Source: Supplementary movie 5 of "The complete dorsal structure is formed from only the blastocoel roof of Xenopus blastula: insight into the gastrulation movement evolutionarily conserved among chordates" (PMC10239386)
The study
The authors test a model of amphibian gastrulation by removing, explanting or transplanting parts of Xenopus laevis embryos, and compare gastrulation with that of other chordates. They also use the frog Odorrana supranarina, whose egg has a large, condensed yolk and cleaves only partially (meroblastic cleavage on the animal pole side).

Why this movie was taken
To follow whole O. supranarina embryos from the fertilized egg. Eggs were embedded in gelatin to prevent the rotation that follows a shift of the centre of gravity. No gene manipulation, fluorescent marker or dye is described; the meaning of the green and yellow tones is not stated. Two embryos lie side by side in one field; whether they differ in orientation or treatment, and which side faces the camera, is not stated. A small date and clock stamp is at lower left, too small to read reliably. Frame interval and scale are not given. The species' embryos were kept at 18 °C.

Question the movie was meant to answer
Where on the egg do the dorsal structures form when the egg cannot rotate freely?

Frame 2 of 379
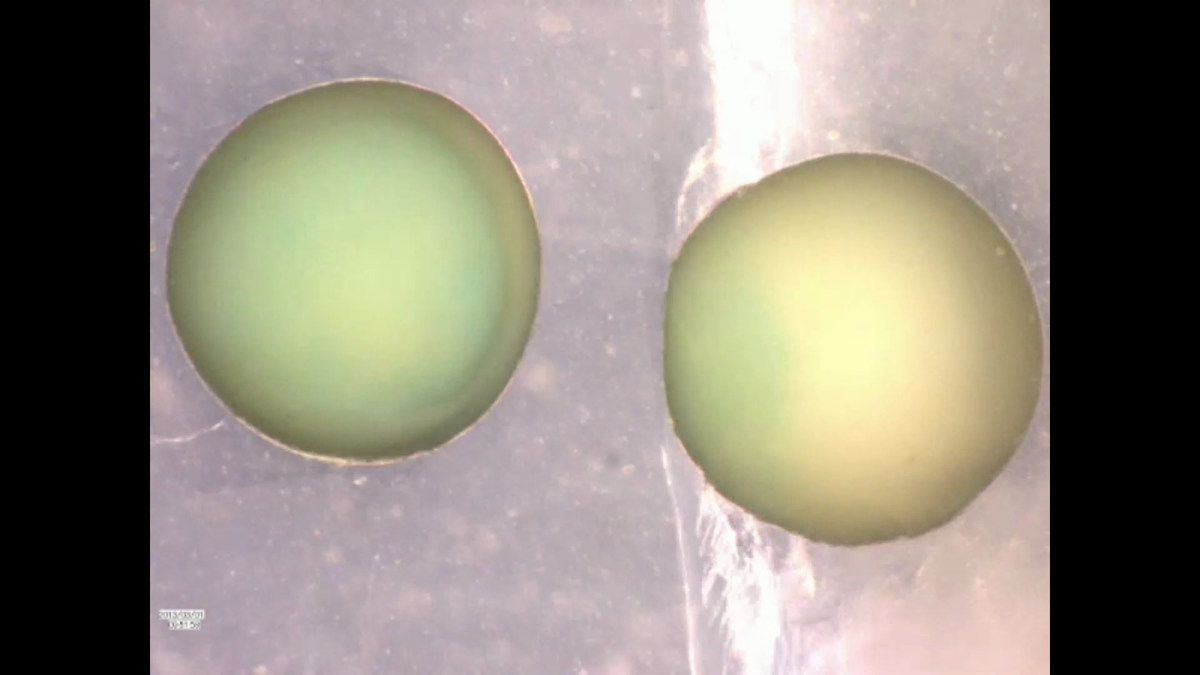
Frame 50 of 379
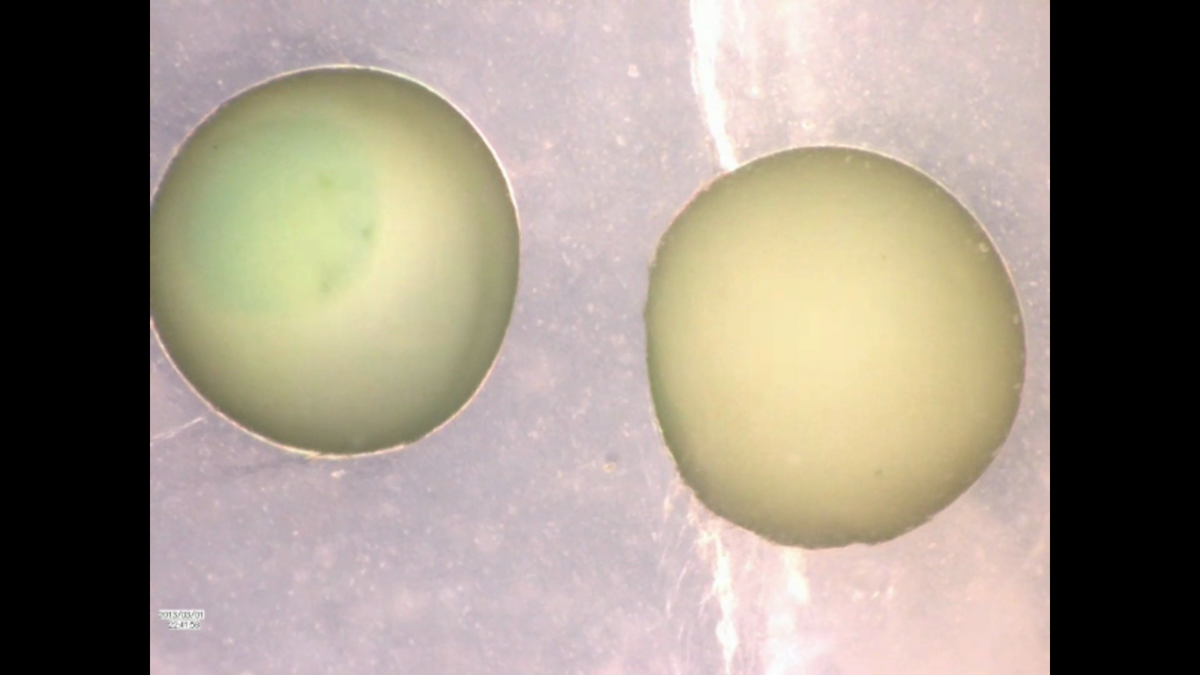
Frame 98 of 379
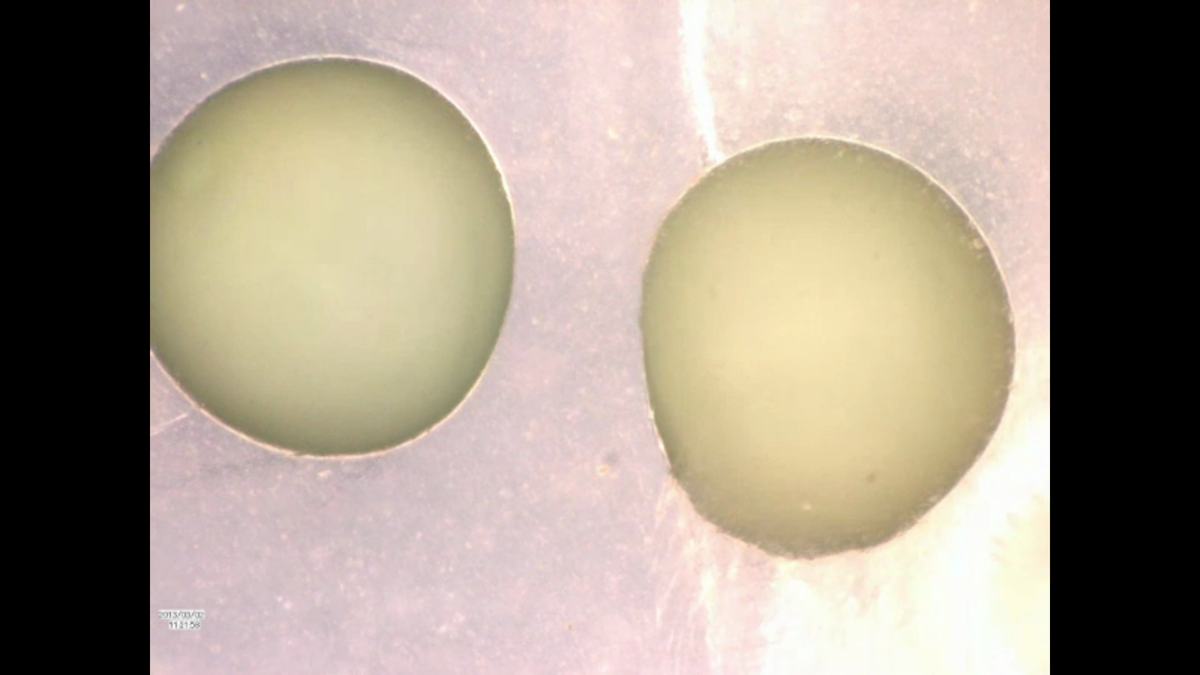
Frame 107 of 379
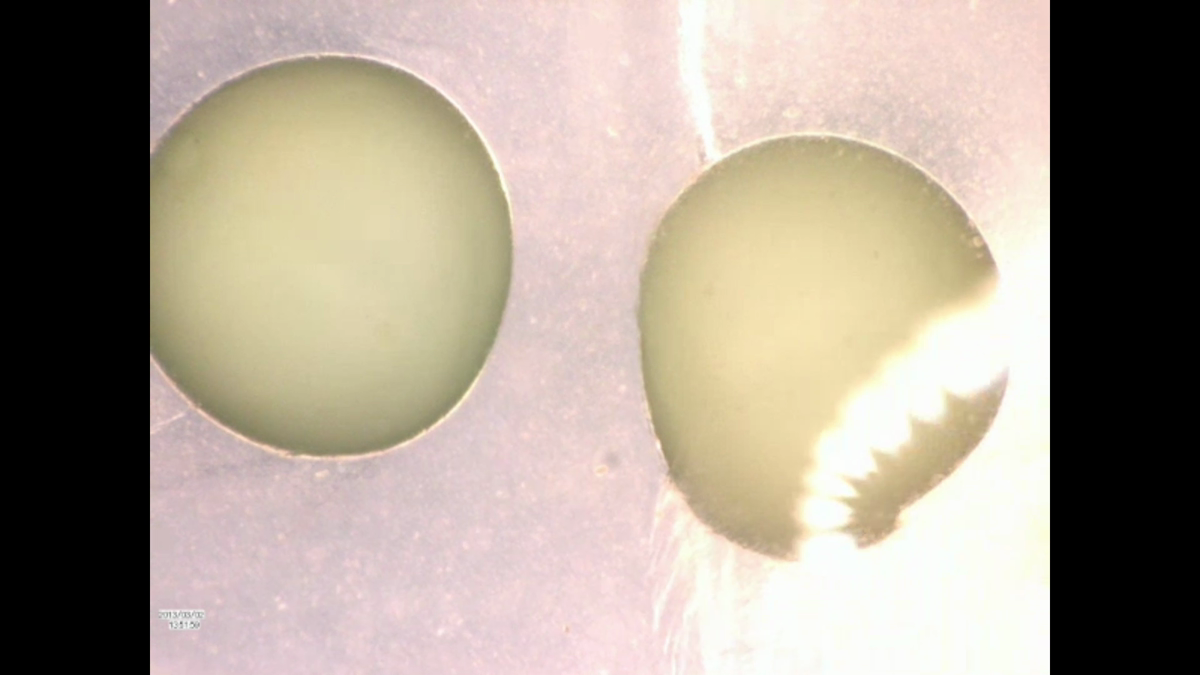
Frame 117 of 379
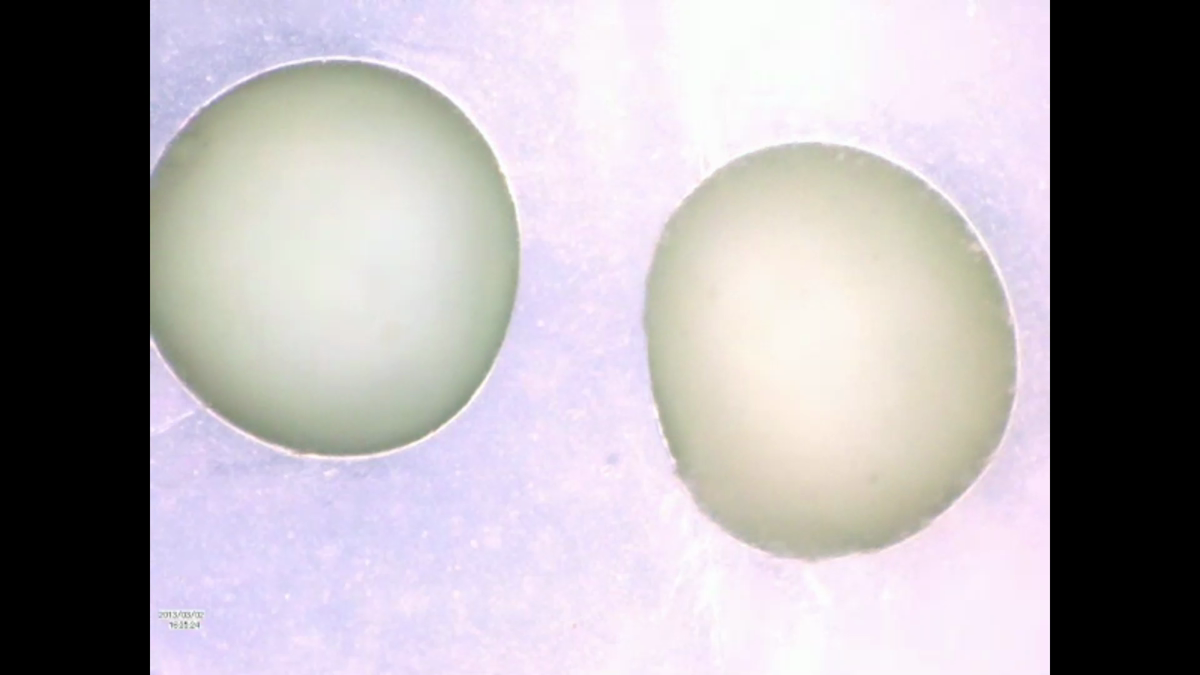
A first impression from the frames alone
Strongly one-sided covering of the yolk: one margin travels almost the whole way while the opposite margin stays near the limb. Seen: the disc shrinks while its centre moves steadily toward one rim, and nearly all the visible travel is by the margin on the opposite side. Shrinkage rules out turning alone. Inference: the lip may close mainly from dorsal to ventral over a large yolk, instead of as an evenly tightening ring. Even closure plus a turn of the whole embryo would look similar.

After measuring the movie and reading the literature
Frog yolk is covered mainly from one side
In one yolk-rich frog egg held in gelatin, one edge of the spreading cell layer swept across the yolk while the opposite edge hardly moved; part of this is the embryo or its yolk shifting, and the rest fits the dorsal-to-ventral closure already described for gelatin-held amphibian embryos.

Not tested, and not testable here: dye-marked dorsal and ventral lips against a vegetal mark, yolk rotation inside the disc after frame 48, and a second embryo. The claim rests on 1 of 1 evaluable embryo out of two in the field.

Early in the movie the left embryo shows its yolk face to the camera, with the border of the spreading cell layer visible as a change from green to pale yellow. Over about 15 hours (16 min per frame, from the stamp) this border crosses the yolk. After removing drift and unwrapping the embryo as a sphere, the first reader's observation holds: the lower-right margin moves from about +54 to -35 degrees, while the upper-left margin stays between about -50 and -68. The disc also shrinks and closes evenly at right angles to the sweep, so turning alone cannot explain it.

The useful test is against marks on the yolk. Up to frame 48, four of six streak tracks shift 8-15 degrees toward the exit side and two do not, while the leading margin has gone 36-43 degrees. A dark spot near the lip moves 16 degrees while the lip moves 29, so the gap narrows from 17 to 4 degrees. Against this reading, spot and lip then travel together until frame 52, a shadow in the covered area shifts 18 degrees by frame 64, and the trailing edge moves outward. A late roll, or dragging of the yolk surface, is therefore likely. Compression or fixed shading may also hide motion. Even with 28-35 degrees of roll, I estimate the leading lip crossed about 55-62 degrees of yolk and the trailing lip 18-25; even closure would need about 50 degrees of roll. One-sided closure is about 70% likely, even closure plus turning about 20%.

The moving margin is best read as dorsal: the neural groove later appears on the face that had carried the disc, roughly along the sweep, with head at lower right and tail at upper left. The mechanism is untested. In the right embryo the far margin is hidden and the axis does not clearly follow the sweep.

The result is expected. The source paper says dorsal structures form on the vegetal side, and Fig. 6d draws the dorsal lip passing over the vegetal pole while the ventral margin stays put. Yanagi 2015 states that in gelatin-held embryos the lip closes from the dorsal position toward the ventral lip. Asymmetric closure is reported in the yolky egg of Ensatina, and dorsally biased convergent extension is a known candidate cause. Only the estimated split is left as new.

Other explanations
1. Even closure plus turning: about 20%. For: four of six streak tracks, the near spot, the late shadow and the trailing edge all shift toward the exit side; both embryos' discs leave on the same image side; weak texture may be held still by compression. Against: about 50 deg of turning is needed; 0-15 deg is measured to f48 and roughly 28-35 deg is the largest total suggested by the marks.
2. Pure turning without closure: under 1%. The disc shrinks in both directions and disappears.
3. Foreshortening at the limb hides ventral advance: about 8% as the main cause. At -55 deg a 10 deg advance should still project to about 18 px.
4. Contraction or dragging of yolk surface by the lip: a contributor that cannot be separated from roll. The near spot moves more than most far streaks (16 versus about 8-10 deg).
5. Drift, splice or lighting artefact: under 1%.

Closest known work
PMC4402005 (Yanagi 2015; opened by passages): nearest. Gelatin-held embryos imaged every 10 min; "the blastopore lip starts closing from the position where the dorsal lip existed originally toward the ventral lip, so that the neural plate is formed on the vegetal surface". Same preparation and conclusion. O. supranarina is among its collected animals, but the passages read do not name the species in Movies S1-S2. Left as new: only an approximate split of travel between the two margins, with natural yolk marks, in one O. supranarina embryo.
PMC2938725 (Ensatina, 6 mm yolky egg; opened by passages): blastopore closure "is asymmetrical", with little ventral-lip involution and more dorsal involution. Different species; no gelatin time-lapse in those passages.
PMC5896886 (Shook 2018; opened by passages): in Xenopus, symmetric convergent thickening gives way to asymmetric convergent extension; ventralized Xenopus and Gastrotheca close symmetrically. A candidate mechanism, in other species.
PMC9064293 (search result only): symmetric closure in ventralized embryos.

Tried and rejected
Whole-cap plane fit on a fixed colour threshold: rejected, white-balance drift shrank the disc and residuals reached 0.11. Three-parameter sphere registration: no output, replaced by shift registration on the unwrapped sphere. Short-step registration: mostly zero despite a passing synthetic control, not used as evidence of a still yolk. Level crossing fails where the yolk centre is pale. My first draft said the lip overtakes the spot; the gap measurement shows it closes to 4-5 deg and then holds until f52, so this was withdrawn. Groove angle by structure tensor is nearly constant (27 deg) across frames and may reflect shading. First stamp crop missed the picture, redone.

